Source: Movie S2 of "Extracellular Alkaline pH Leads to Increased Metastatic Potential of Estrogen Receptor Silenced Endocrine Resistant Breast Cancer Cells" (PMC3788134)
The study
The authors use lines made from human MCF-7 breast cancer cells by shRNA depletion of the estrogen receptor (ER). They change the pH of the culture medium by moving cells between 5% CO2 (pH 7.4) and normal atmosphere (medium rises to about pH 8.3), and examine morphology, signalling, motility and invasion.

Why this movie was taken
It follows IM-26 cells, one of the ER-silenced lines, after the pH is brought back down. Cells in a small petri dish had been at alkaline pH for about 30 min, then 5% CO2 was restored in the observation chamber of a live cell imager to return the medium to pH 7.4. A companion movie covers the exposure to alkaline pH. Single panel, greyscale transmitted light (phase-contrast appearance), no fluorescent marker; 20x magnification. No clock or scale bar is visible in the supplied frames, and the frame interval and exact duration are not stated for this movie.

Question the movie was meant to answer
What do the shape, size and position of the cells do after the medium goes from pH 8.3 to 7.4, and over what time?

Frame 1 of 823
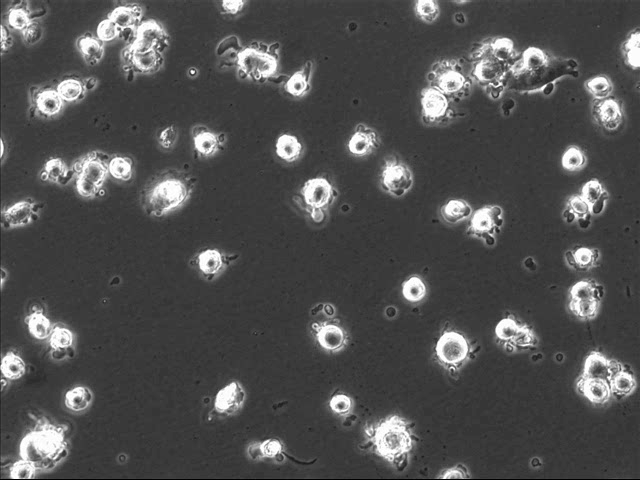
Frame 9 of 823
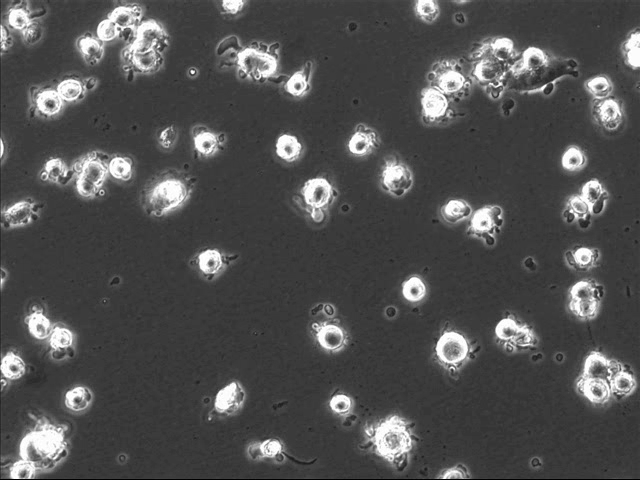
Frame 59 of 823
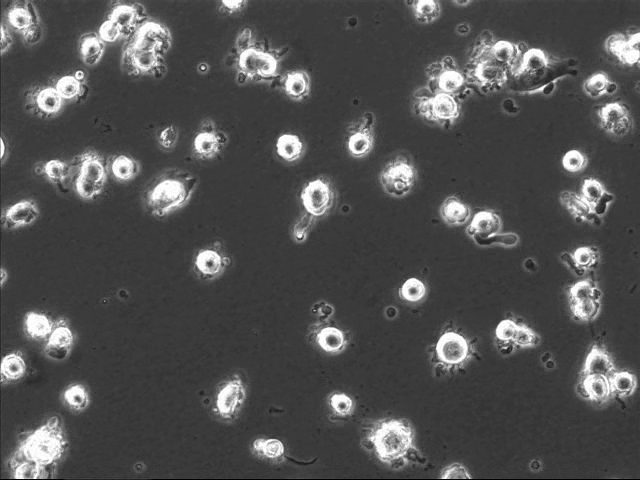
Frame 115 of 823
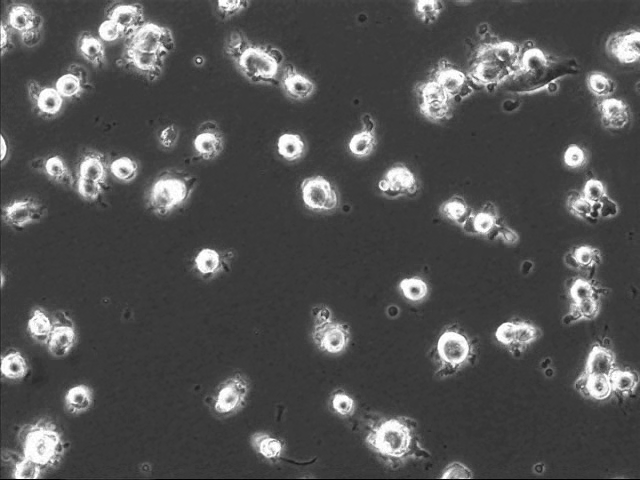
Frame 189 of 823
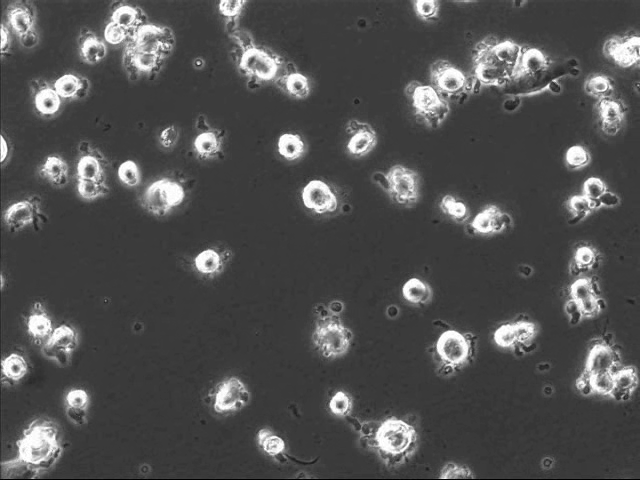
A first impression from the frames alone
The recovery movie is made of the contraction movie's images in reverse order, so it is not independent evidence of recovery. Image comparison in the earlier notes found that all 89 distinct images also occur in the companion alkaline-contraction movie, in exactly reversed order. Independent recordings could not repeat every bleb in reverse. Two features suggest this file is the reversed one. Dark beads and strands stand on the dish before a sheet edge arrives (right of centre, about 641-697). Lobes also tend to grow slowly and vanish quickly, opposite to known bleb kinetics, though that asymmetry is modest. The contact sheets alone cannot show the match. A file or assembly mix-up would explain it, and no intent can be inferred. The consequence is that reversibility and its time course are unsupported by this file.

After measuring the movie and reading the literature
Recovery movie is the contraction movie run backwards
The published movie said to show breast cancer cells recovering their shape after alkaline exposure contains the same pictures, in reverse order, as the last three-quarters of the movie of the same cells contracting, so it cannot show recovery.

The question for this movie was whether ER-silenced breast cancer cells, rounded by alkaline medium, spread again when the pH falls, and how fast. On screen a number of round, blebbing cells appear to flatten into thin sheets. But these are the cells of Movie S1, the alkaline contraction, and the two files share their pictures.

All 89 distinct S2 images, and all 412 decoded frames, have an S1 counterpart. With one fixed mapping, partners correlate at 0.9988-0.9994; the next-best S1 image reaches at most 0.980. The match runs backwards one image at a time, without gaps. Shifting by one image drops the mean correlation to 0.968, and same-direction pairing gives 0.796. Shift is zero in 89 of 89 pairs, and the worst local difference is below a third of the smallest seen one image away. The cell-division movies do not match. Separate recordings of blebbing cells could not do this.

Which file is backwards is inferred; no raw files were available. Fig 1C uses the S1 field, and passing debris fixes its 21 and 22 min panels as S1 images 21 and 22. Only its 39 min panel falls, by eye, within the shared stretch. S1 enters that stretch without a clear jump. In one cluster, S1 order shows retracting sheets leaving strands; S2 order shows strands first, and rounding cells are known to leave such fibres. Bleb growth and retraction, the first reader's other clue, failed as a test: the asymmetry is small and changes sign.

The paper calls recovery "another experiment" and says S2 shows what Fig 1D shows. Fig 1D shows cells that I did not find in S2, by eye. So the narrow conclusion holds: this file is no evidence of recovery or its time course. It does not follow that recovery is unsupported: Fig 1D, the reported 2-3 h return of plated cells and blots from other lines stand apart from S2. A wrong or wrongly assembled file would explain it; the cause is untested and intent cannot be judged. By extrapolation, S1 spans about two hours rather than the captioned 39 min.

Image reuse between conditions is a known problem. I found no notice of this case in PMC, but PubPeer and the journal site were out of reach. It matters for the record and for anyone reusing the movie, and adds no new biology. Timestamped raw recordings would settle it.

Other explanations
(a) Two recordings of one field, recovery retracing contraction. Against: 89 of 89 images match with zero shift, and the worst local residual (10.9) is far below the smallest one-step residual (38). For: nothing found. <0.1%.
(b) S2 is genuine recovery and the last 89 images of S1 are recovery footage reversed. Against: Fig 1C times, the continuous S1 join, strands in one cluster. For: no clock in either file, only one Fig 1C panel in the shared part, bleb kinetics undecided. About 4%.
(c) Decoding or registration artefact. Against: different frame sizes and separate encodings, one fixed mapping, a match one image wide, and S3/S4 at most 0.21. <0.1%.
(d) Reversal meant as illustration. Against: caption and text present S2 as recovery after pH 8.3 to 7.4, in "another experiment". About 1%.

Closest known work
Nearest opened: PMC4941872 (passages read), a survey of inappropriate image duplication: identical microscopy images presented as different experiments (category I) and images shifted, rotated or reversed (category II); 4.3% of screened PLoS One papers. Same: one image set stands for two conditions. Differs: still figures and spatial reversal. Left as new: this specific case, a whole movie reused in reversed time order.
PMC3788134 (source, passages read): reports recovery, not reuse.
PMC5874017 (same group, 2018, passages read): repeats alkaline rounding and blebbing in pII; passages found mention no correction.
PMC10165398 (passages read): rounding cells leave retraction fibres.
PMC4632591 (passages read): blebs retract in 1-2 min.
PMC12505991 (not opened, abstract only): duplication-screening software.
No correction found in PMC; PubPeer and the journal site could not be searched.

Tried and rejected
Went against the first reader's reading: bleb kinetics as an arrow of time. Half-height rise v decay in S1 order was 1.67 v 1.74 images in one half but 1.44 v 1.35 in the other, and 1.76 v 1.74 overall; increment skew was -0.88, 0.01 and -0.09, while 17 of 27 tiles were positive. Blebs cycle in 1-2 min, too fast for images about 1 min apart. "Grow slowly, vanish quickly" is not supported.
Weak: background grain, 74 of 90 holds, median r 0.19. Texture-based cell area changed little (0.34 to 0.30) because it reads halos as cell; bright-pixel fraction tracks rounding (S1 0.048 to 0.087, S2 0.085 to 0.065) but gives no direction.
S1's early brightness drop (87 to about 64) lies mostly outside the shared part, so it does not date it.
Could not be run: template matching of Fig 1C/1D, as the figure files are not in the sandbox; comparison of raw files.

